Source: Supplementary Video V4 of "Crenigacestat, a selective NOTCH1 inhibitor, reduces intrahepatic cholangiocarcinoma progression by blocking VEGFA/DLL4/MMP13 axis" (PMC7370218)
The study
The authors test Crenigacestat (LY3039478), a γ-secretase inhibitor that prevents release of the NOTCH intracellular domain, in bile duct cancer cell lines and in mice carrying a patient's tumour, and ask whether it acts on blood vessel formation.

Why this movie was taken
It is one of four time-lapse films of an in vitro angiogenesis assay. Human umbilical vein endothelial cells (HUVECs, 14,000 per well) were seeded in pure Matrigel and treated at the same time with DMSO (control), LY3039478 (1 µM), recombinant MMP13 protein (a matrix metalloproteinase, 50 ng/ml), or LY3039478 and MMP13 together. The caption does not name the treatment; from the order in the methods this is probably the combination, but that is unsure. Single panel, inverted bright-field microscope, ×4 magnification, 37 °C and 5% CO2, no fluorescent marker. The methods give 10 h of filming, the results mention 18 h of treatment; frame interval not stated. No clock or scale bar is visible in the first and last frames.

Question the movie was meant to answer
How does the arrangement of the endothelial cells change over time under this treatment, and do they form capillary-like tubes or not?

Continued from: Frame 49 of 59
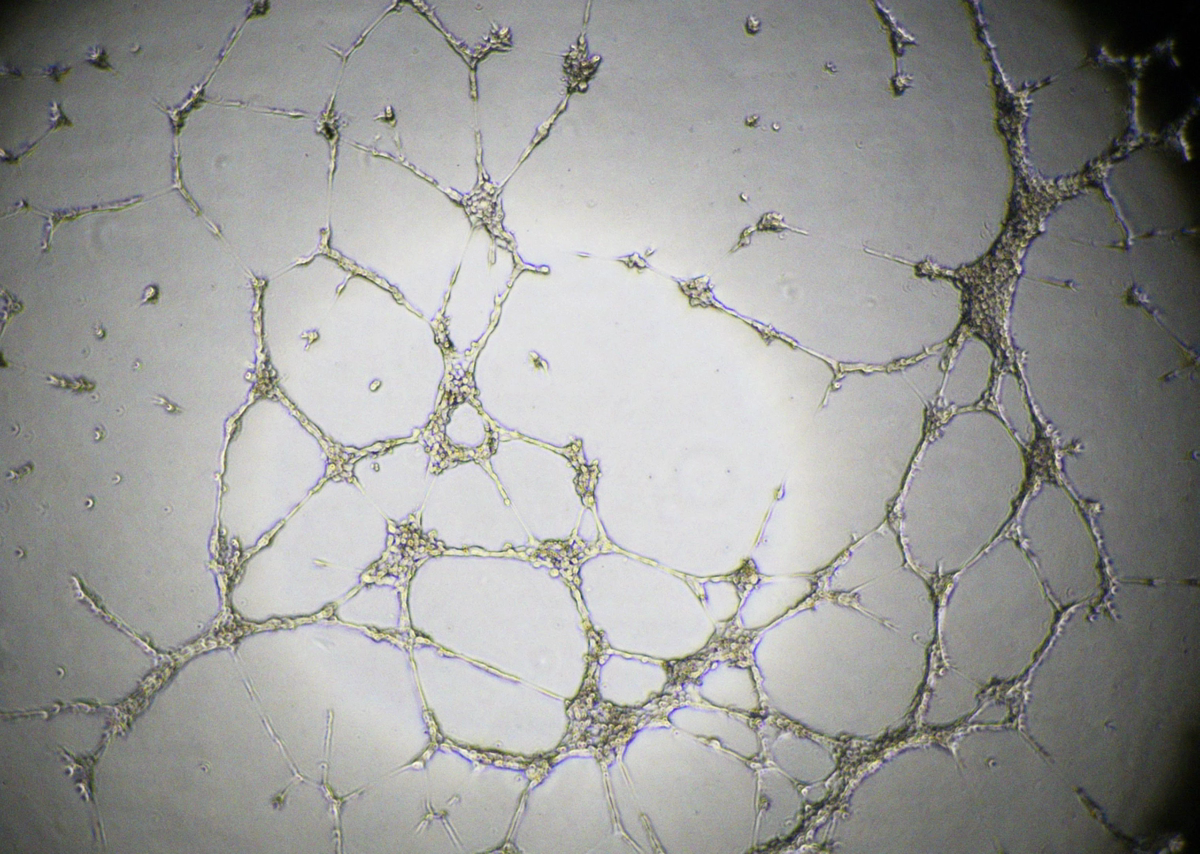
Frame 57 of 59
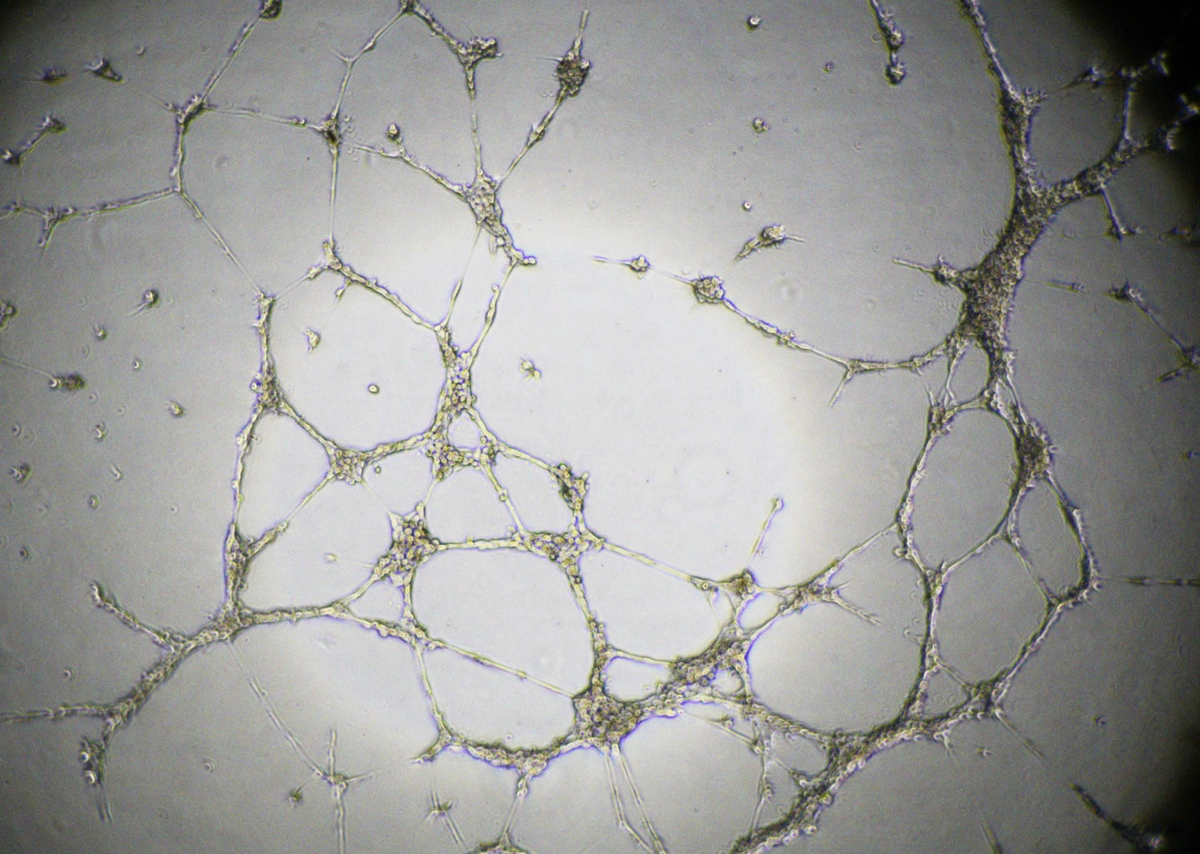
The endothelial network is still contracting inward while cells refill some thinned links. The left and right cords of the central mesh system shift toward each other, while most stranded cells stay nearly in place, so tension within the connected cords is probably moving them rather than drift of the whole gel.

Small meshes shrink first. The central ring narrows as its cells pack together, though a small opening remains, the openings in the lower band narrow, and parallel strands at the lower right draw into one node. Beside the lower band, cells withdraw from a thin strut until barely a thread separates its triangular mesh from the larger space. The diagonal cord on the left of the system also empties in its middle, as its cells gather toward the two ends.

Elsewhere, cells re-enter links that had been reduced to threads. The strut below the ring is occupied again down to its lower node, and at the upper left thinned chains become continuous bands of cells. A surviving thread probably serves as a track for this return. The broken arch, with no visible thread left across its main gap, stays open.

Tubes thus formed and largely persist late in filming, as a coarsened, remodelling network. One companion well is by now broken into separate fragments. If that is the inhibitor-only well, as the film order suggests but does not prove, persistence here would fit MMP13 support.

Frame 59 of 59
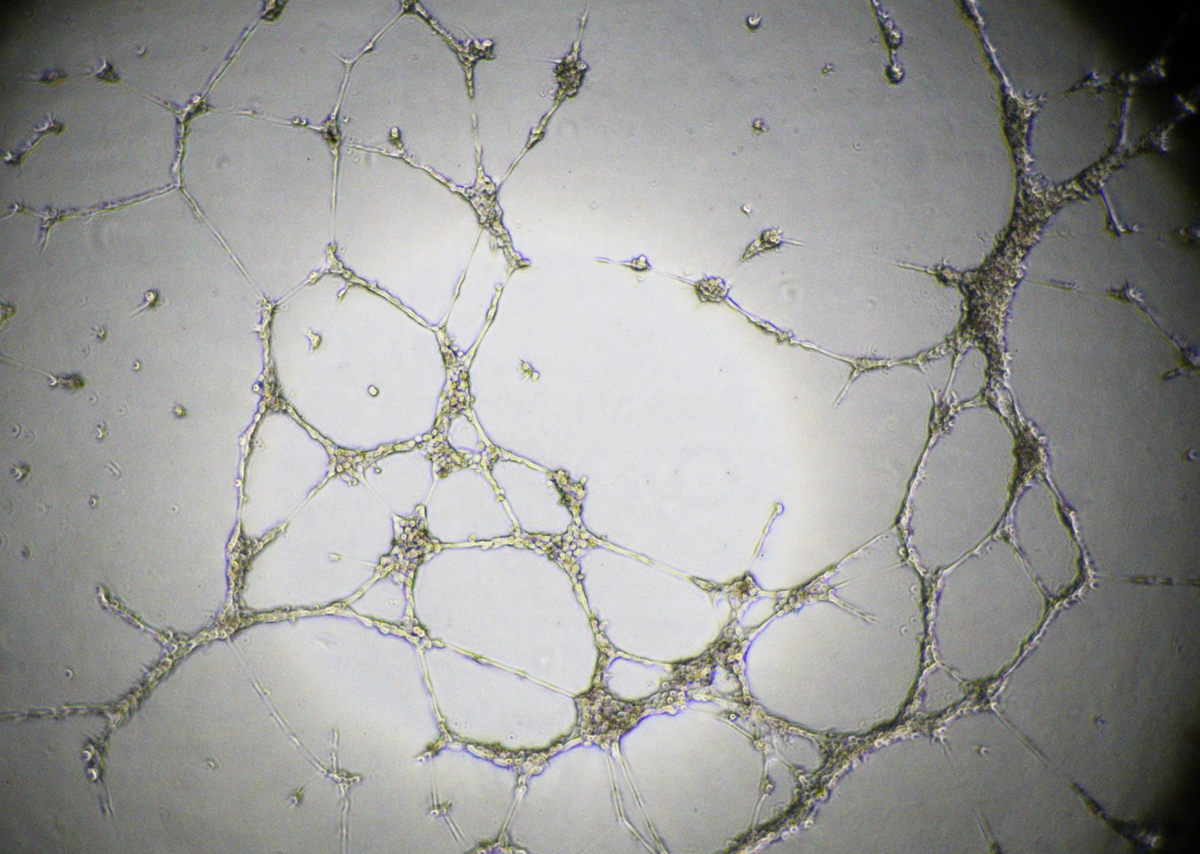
The endothelial cells make only small adjustments over this last interval, continuing the slow contraction with no new phase. The lower band tightens slightly: its small openings narrow as the cells around them draw together, while the large neighbouring meshes keep their shape. The central ring still encloses a small opening. Thin links in the upper part stay taut, the broken arch remains open, and stranded cells barely move, probably because they lack partners to pull against.

The cells therefore do form a capillary-like network, which ends with fewer, thicker cords and larger meshes but remains largely connected. Contractile tension balanced by cell–cell and matrix adhesion probably sustains it.

Of the other wells, two also end connected and one ends in fragments. If the fragmented one received the inhibitor alone and this one the combination, the result is compatible with MMP13 supporting network persistence despite Notch inhibition. One field per well with uneven seeding and unconfirmed labels cannot show rescue, and bright-field cannot reveal lumens or confirm that NOTCH cleavage was blocked.

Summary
Endothelial cells on Matrigel build a network by gripping the gel, pulling on it and adhering to each other. Timing can be given only in frames; if filming lasted 10 h, each frame is roughly 10 min. At frame 1 the HUVECs are rounded and unconnected. By frame 9 they have elongated and joined into chains and the first closed meshes, and by frame 15 smoother cords border open meshes across the denser areas. From then to frame 34, cells gather into nodes and thicker cords, small meshes close and the crowded upper right packs into a solid band, while late links still form in sparser areas. From about frame 34 pruning dominates: the bridge across the largest space parts by frame 39, then the arch above it breaks by frame 49. Other links empty to fine threads without parting, and some, including the strut below the central ring, are refilled by cells by frame 57. At frame 59 a coarser, largely connected network remains; from frame 15 the closed meshes fall by more than half and the cell-covered area by about a third or more. Actomyosin tension balanced by adhesion probably drives this sequence: in epithelial carcinoma cells on Matrigel, inhibiting myosin II slows the opening of cell-free areas [PMC6834294]. Division is not needed to explain it.

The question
Yes, the cells form capillary-like cords enclosing meshes. The arrangement changes from scattered round cells (frame 1) to a many-meshed network (frames 9–15), then to fewer, thicker cords and larger meshes (frames 34–59). The movie answers this descriptive question clearly, except that bright-field cannot show whether the cords are hollow tubes.

It answers the treatment question only partly. All four films of the assay show a network that then coarsens, so neither step marks a treatment. The difference is late persistence: in the second film the network breaks into separate pieces, the largest holding only about half of the cell-covered area, whereas in this film and the other two the largest piece keeps roughly 70–90%. If the films follow the order in the methods, which is unconfirmed, the second is inhibitor alone and this one the combination, compatible with MMP13 helping the network persist under Notch inhibition. With one field per treatment, somewhat denser seeding here than in the second film, and a first film that starts later in assembly and is shorter in frames, this is suggestive only.

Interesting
First, local density seems to set both timing and form. Crowded cells become solid bands, moderate density gives meshes, and sparse cells connect late or stay stranded. This could mean that traction reaches neighbours only over a limited distance. I am fairly confident of the pattern, less of the cause; seeding graded densities on gels with embedded beads would test it.

Second, links fail by emptying to a thread as cells leave for stronger strands. Where the thread survives, cells can return along it; where it parts, as in the bridge and the main gap of the arch, the gap stays open. Tension may select well-populated cords, and the thread may act as a track for repair. I am moderately confident of the sequence, while guidance is a guess. Laser-cutting threads, imaging matrix fibres and lowering contractility with blebbistatin would test both.

Third, the left and right cords of the central meshes shift toward each other late while most stranded cells nearly hold their places, suggesting tension shared across cords rather than drift of the gel. I am moderately confident. Bead tracking with traction measurements, comparing MMP13 with a catalytically inactive form, would show whether matrix digestion weakens anchorage.

